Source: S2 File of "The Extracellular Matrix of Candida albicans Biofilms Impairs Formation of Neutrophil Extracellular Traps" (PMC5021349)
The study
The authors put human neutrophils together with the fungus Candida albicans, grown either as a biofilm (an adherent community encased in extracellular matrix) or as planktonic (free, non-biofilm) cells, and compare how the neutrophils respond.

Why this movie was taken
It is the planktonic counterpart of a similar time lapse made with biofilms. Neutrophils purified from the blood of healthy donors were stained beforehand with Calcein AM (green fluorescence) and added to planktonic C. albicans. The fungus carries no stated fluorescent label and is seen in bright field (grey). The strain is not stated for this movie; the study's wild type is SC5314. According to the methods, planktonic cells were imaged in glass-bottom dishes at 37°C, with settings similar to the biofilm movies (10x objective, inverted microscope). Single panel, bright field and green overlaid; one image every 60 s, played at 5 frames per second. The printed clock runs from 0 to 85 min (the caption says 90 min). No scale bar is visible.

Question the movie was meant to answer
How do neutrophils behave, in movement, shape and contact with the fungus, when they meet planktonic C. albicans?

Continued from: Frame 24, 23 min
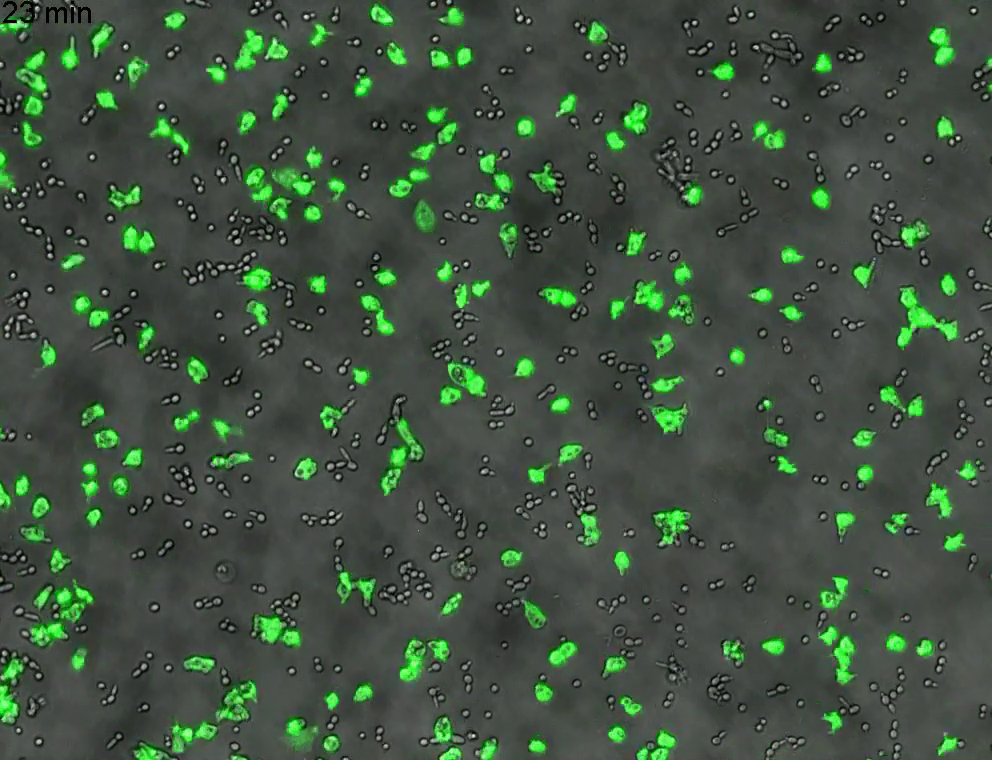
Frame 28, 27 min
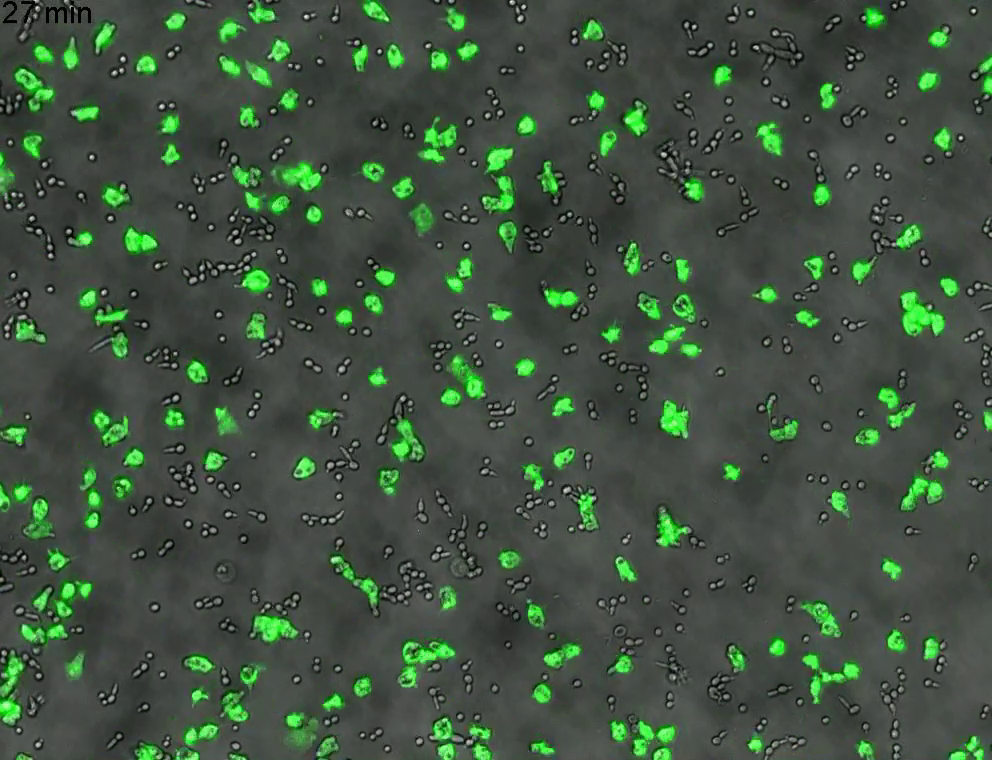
The neutrophils are tightening around fungus they have already caught, and fewer of them are searching: the typical step is now about a fifth of a cell width per minute. The group over the short yeast chain has drawn in its arms and stayed a compact cluster for several minutes. A fan-shaped group left of it contracts the same way, as expected if actomyosin hauls membrane back around prey. The pair on the yeast rosette has reshaped, but fungi still protrude, so that target is gripped rather than cleared. Likewise, the cell drawn along the filament has shortened while the filament remains.

Toward the lower right, one neutrophil leaves its gapped partner as a thin, dim sheet, then becomes compact and bright, showing again that dimming can be reversible. Two rounded cells nearby turned angular and crawled off, so roundness can be temporary.

The tethered bright body has lengthened beside a yeast and faded, so a shed fragment losing calcein is plausible. One gapped mid-field cell has also dimmed, which leaves thinning or leakage open. The upper-middle oval remains dim, yet its total calcein has held steady since 23 min, so it is flattened rather than leaking. No new ghost is evident.

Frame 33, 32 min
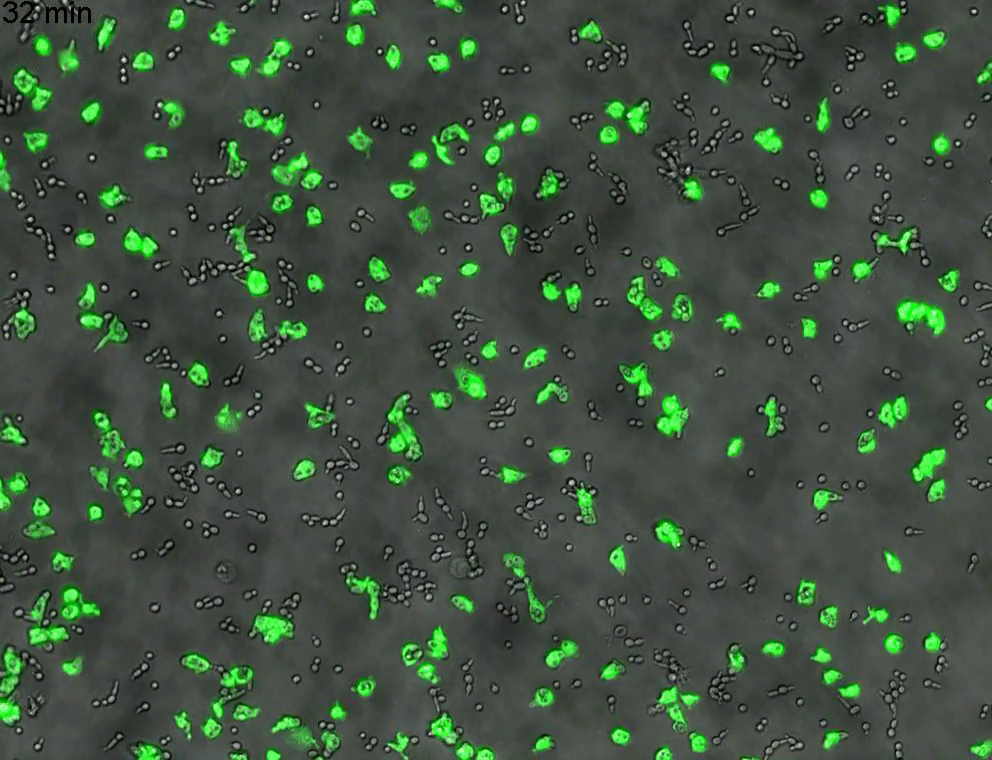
The neutrophils are spreading along fungal chains and filaments, adding reach where one cell cannot enclose the prey. At a filament-containing clump below mid-field, a roaming cell reaches the exposed upper end at 29 min. By 32 min it lies drawn out along it, while its neighbour holds the lower part. Near the right edge, another stretches between yeasts with fungi still visible at both ends, and one beside a short chain has extended over it. This suggests successive receptor contacts guiding actin-rich membrane along the prey; the still-visible fungi argue against completed ingestion.

The free fungi are changing too: many single yeasts now carry a tapering tube one to two yeast diameters long, probably germ tubes, so untouched prey is becoming harder to swallow.

Roaming is dwindling but continues: one mid-field crawler draws out a long, thin tail at 28 min, then retracts it by 30 min as it meets a neighbour. Arrivals at prey remain scattered, with no field-wide swarm.

The dim upper-middle oval stays put with its total calcein unchanged, so it is flattened, not leaking. Both ghosts persist, and no new one is evident.

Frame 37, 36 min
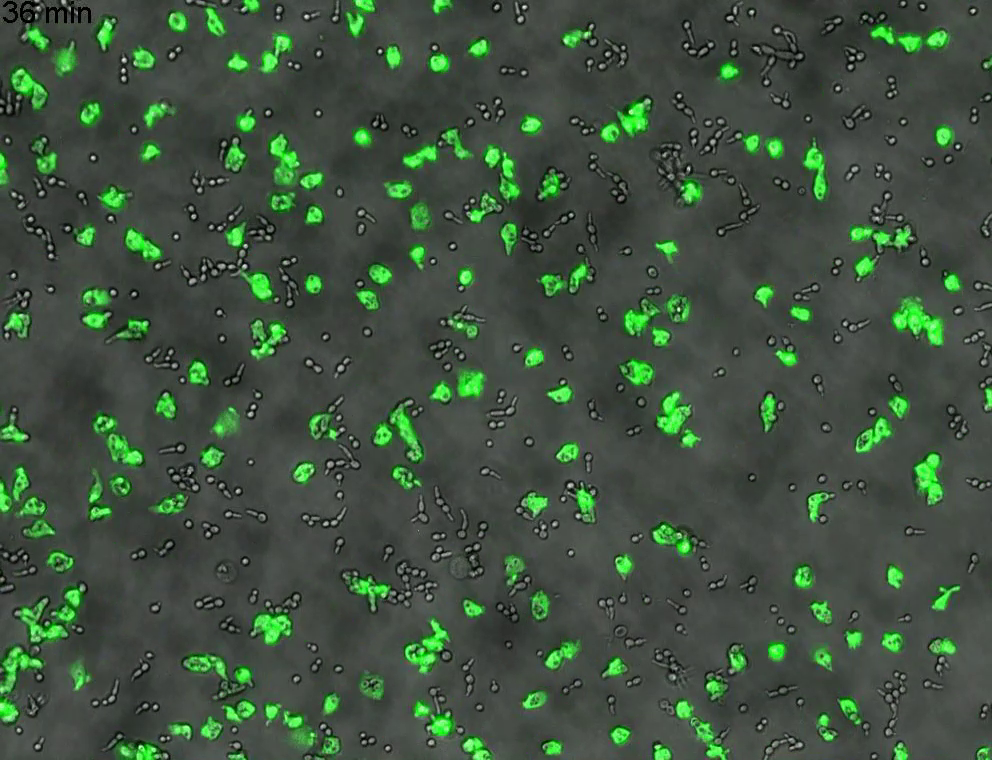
The neutrophils are drawing in around prey they had stretched over, and some of those left holding fungus gain company, but one is being damaged at its prey. The cell drawn out over a short chain, right of mid-field, has shortened into a gapped spindle with fewer yeasts protruding. Further left, a neutrophil curved around a few yeasts at 32 min becomes compact within a minute, hiding most of them; both changes fit phagocytic closure, though hidden yeasts could mimic it.

A crawler reaches a short filament cluster just above mid-field at 33 min. By 35-36 min its calcein has broken into bright beads beside a small, dimmer body, suggesting that it is fragmenting or leaking where it grips the fungus. Another settles on a yeast group lower down. Near the right edge, a newcomer reaches the neutrophil stretched between yeasts, where fungi still protrude. Other pairs separate, so gatherings remain local and could reflect short-range signals or chance encounters.

Toward the bottom, one gapped neutrophil has widened and dimmed, from thinning or partial leakage. The upper-middle oval stays dim but keeps its total calcein, and no new ghost is evident.

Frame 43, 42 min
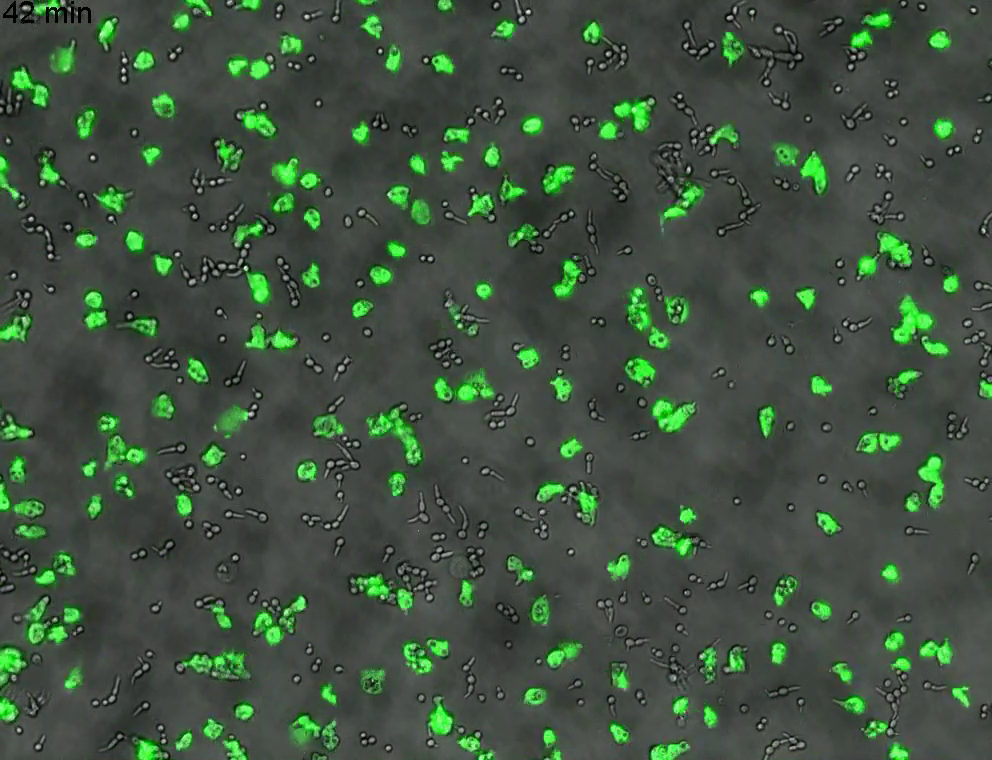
The neutrophils are still redistributing between captured and free prey, though over half now hardly move from one minute to the next. The cell damaged at the filament cluster above mid-field stretches a faint strand with dark inclusions away from the fungus from 38 min, a sign of continuing breakdown. Another has switched from crawling to a thin, dim state: it moves through the upper right, then from 39 min slows, spreads and dims around dark inclusions. Thinning over yeasts or partial leakage would both fit; it is not a ghost.

Near the right edge, the newcomer merges with the cell stretched between yeasts, and the pair contracts by 42 min, swinging the fungi held at its far end round with it. This fits actomyosin hauling on receptor-bound prey. A second fungal group just beyond their reach stays untouched. Below them, a crawler reaches a budded yeast and spreads over it.

Recruitment remains individual. One neutrophil lingers below the long clump, then joins its holder by 42 min, trailing a thin tail; another leaves a mid-field cluster and crawls several body lengths to the edge of a second group. Gapped cells persist, as expected for retained phagosomes. There is no new ghost.

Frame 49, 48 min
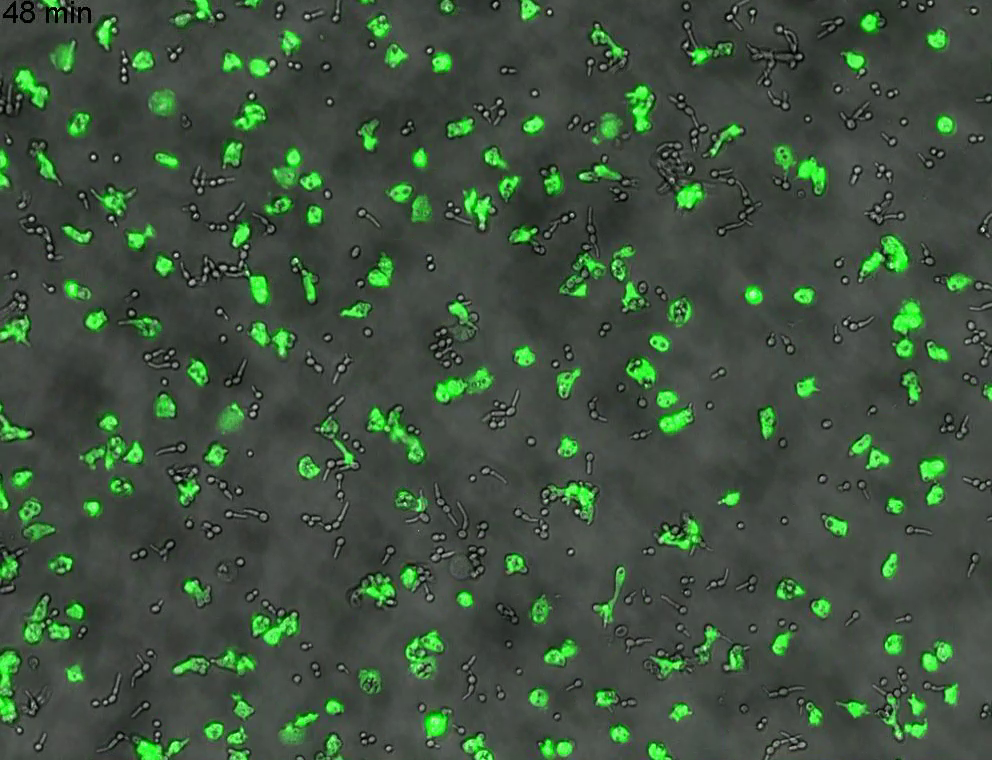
The neutrophils continue to hold fungus, but a third cell has now lost its calcein, the one fragmenting at the filament cluster just above mid-field. Its faint strand, with dark inclusions, swings round the fungi while a bright roamer arrives at 43-45 min. By 47 to 48 min the strand is gone and a round, granular, nearly unlabelled body lies there, as expected if the leaking cell rounded up and lost its remaining cytosol. Decline began soon after it gripped the fungus, so prey-induced damage is plausible; no NET is resolved. At the top edge in the upper left another small cell has been shrinking and fading since about 38 min.

Two other upper-field cells, bright at 42 min, become round with soft, hazy outlines. They have probably lifted slightly out of focus, so their dimness is weak evidence of leakage. The dim cell in the upper right has regained brightness around its gaps, favouring thinning there.

Elsewhere, one neutrophil extends a long arm down a fungal chain, and another lies along a clump in the upper middle. The long clump's holders have contracted into a compact, lobed mass without removing it. Free yeasts now commonly bear tubes two to three yeast diameters long.

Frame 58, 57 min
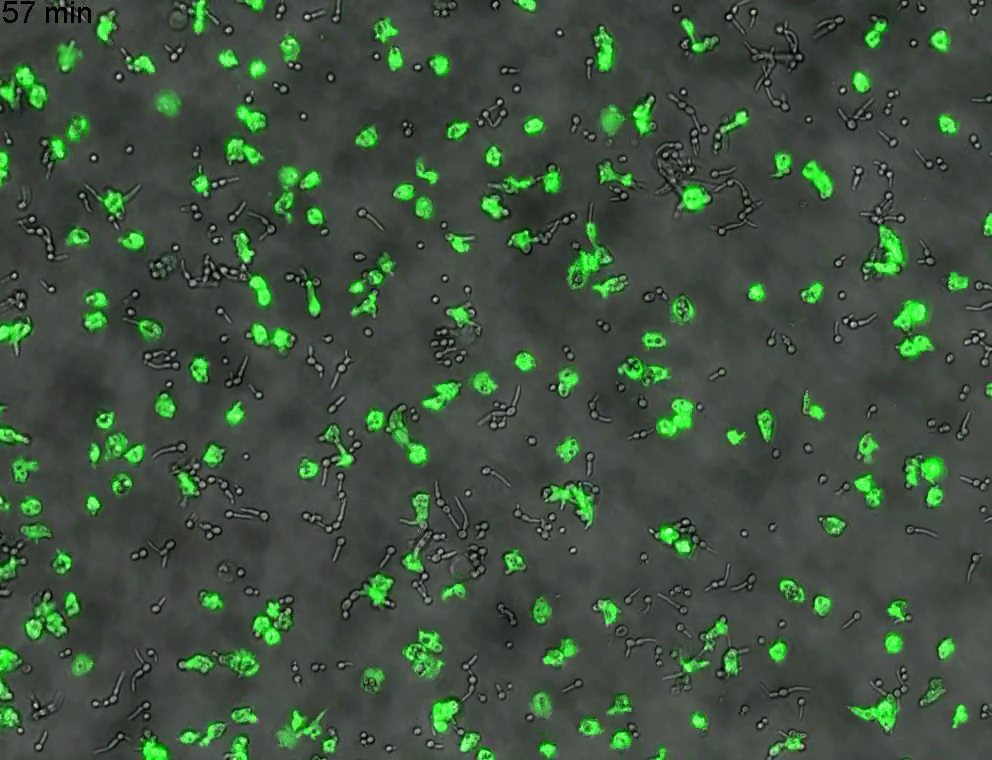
The neutrophils are still carrying and gripping fungus, while rupture becomes more frequent. Near the right edge, a gapped cell crawls about four body lengths to join a bright neighbour and keeps its dark inclusions, so probable phagocytosis does not end motility. A smaller roamer crosses open dish and stops beside a gapped, nearly stationary cell, and a long-tailed neutrophil below mid-field pulls in its rear. These are now exceptions: about two thirds of the cells barely move each minute.

Large prey is held rather than cleared. The neutrophils on the yeast rosette contract into two compact bodies, leaving fungi exposed. Toward the lower right, several neutrophils converge at a fungal group and form an armed mass over its lower part, compatible with local recruitment or chance meetings.

Three more cells become ghosts. The fading one at the upper-left top edge is gone by 49 min, and another at the top edge by 54 min, leaving yeasts beside it. A third, left of and above mid-field, dims from 51 min and opens at 57 min, when a cluster of about five round yeasts spills out beside its pale remnant. That shows its gaps were real fungal cargo, and the freed yeasts bear no tubes although free neighbours do. No NET is resolved.

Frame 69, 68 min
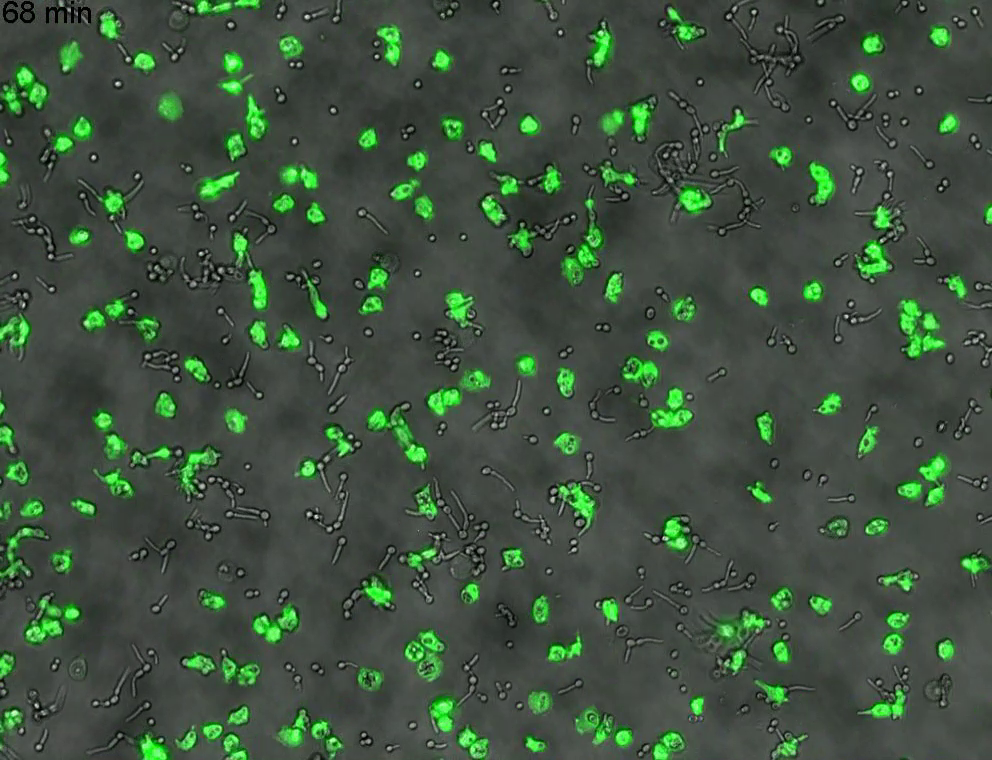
The neutrophils are mostly settled on their prey, and loss of membrane integrity is spreading among them. Calcein disappears from three more: one above mid-field becomes a granular ghost by 61 min, a lower-left cell fades over about four minutes to 64 min, and a gapped cell near the lower-right edge, already dim, is empty by 64 min. The first and third leave fungi beside a swollen, pale disc, as if their cargo came out when the membrane failed. The second shows that gradual leakage can precede rupture. A gapped neutrophil toward the right lost a third of its calcein at about 57 min and keeps fading without vanishing.

At the lower-right group, a neutrophil at the centre of a tube-bearing fungal rosette moves three to four cell widths toward its neighbours, and the fungi travel with it. Yeasts and tubes around it become blurred, so the hazy halo is probably a clump hauled up out of the focal plane rather than a NET; calcein does not mark DNA.

Most cells stay bright. Near the right edge, the mass divides and a neutrophil covers the fungal group that had stood untouched beside it. One two-gapped cell keeps its inclusions, favouring retained phagosomes, while large clumps persist.

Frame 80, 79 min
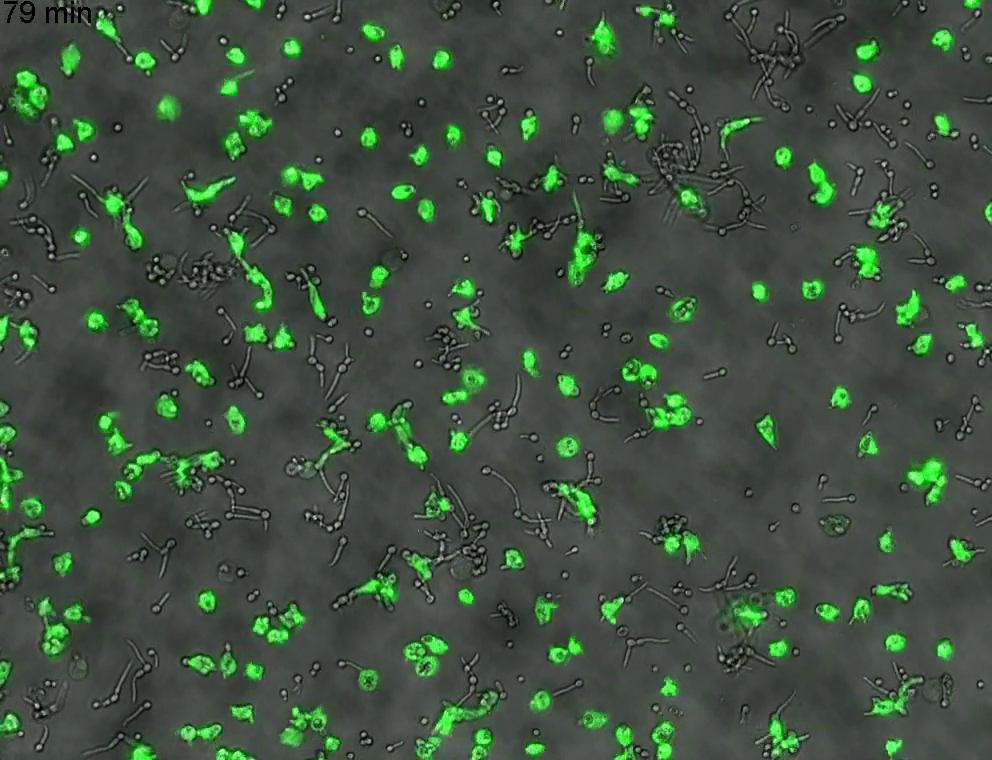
The neutrophils that hold prey are now failing faster than roamers replace them, and several leave their fungi exposed. On the yeast rosette, the upper body disappears between 71 and 73 min, uncovering tightly packed fungi. Rupture fits this speed, though rapid retraction toward its companion is possible. A roamer crawls several body lengths to the rosette by 75 min and puts out arms beside the remaining cell, so the prey attracts another holder, or simply meets one.

At the lower-right group, the neutrophil over the lower yeasts vanishes within a minute at 72 min, again leaving packed fungi. Above it, the hazy halo persists without expanding and still contains blurred yeasts and tubes, so a lifted fungal clump explains it better than a NET.

Clear ghosts also form near the right edge by 73 min, on a filament-bearing clump in the upper middle, where a bright cell empties within a minute at 76 min, and left of mid-field. There a round cell, bright until 77 min, opens by 79 min with yeasts spilling beside its pale remnant. The neutrophil in the large upper filament clump has shrunk and dimmed, fitting partial leakage.

Most others retain calcein but scarcely move. Toward the bottom, neutrophils align along a fungal chain.

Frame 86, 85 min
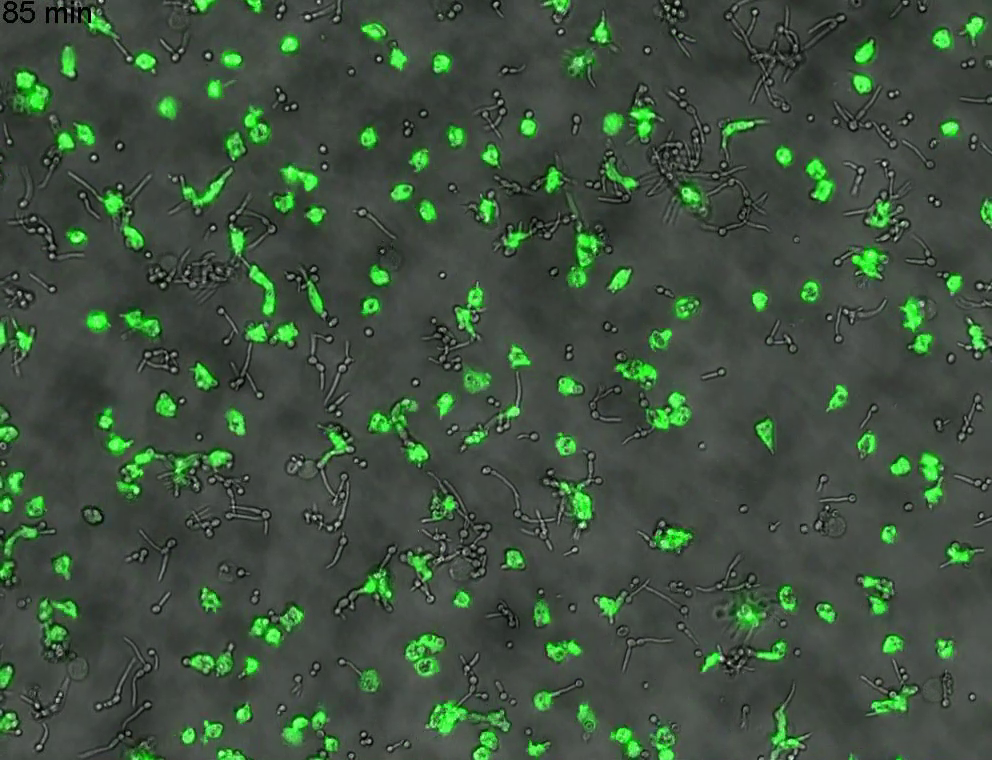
The neutrophils end the movie still recapturing some fungi, although most are now nearly stationary. The exposed yeast rosette is covered again between 82 and 84 min as its two holders spread upward and draw into one mass, so the body lost earlier did not end the attack. At the lower-right group, one neighbour sends an arm to the bared yeasts while a roamer crawls to their other side. Another cell stretches along a mid-field filament.

Losses continue. A bright cell on a tube-bearing clump at the top edge is gone at 80 min. The long-fading gapped cell toward the right opens at 81 min, and the fungi inside it come to lie beside a pale disc. A small, round lower-left cell dims from 82 min and is nearly unlabelled by 85 min. In the upper field a cell pulls away from its partner surrounded by radial streaks, like those round the lower-right mass; both sets match blurred fungal tubes, so neither is good evidence for a NET.

Many free fungi bear tubes about five yeast diameters long, probable hyphal growth. Overall, free fungus elicits early roaming, contact and phagocytosis, then settled gripping with individual ruptures and no field-wide swarm.

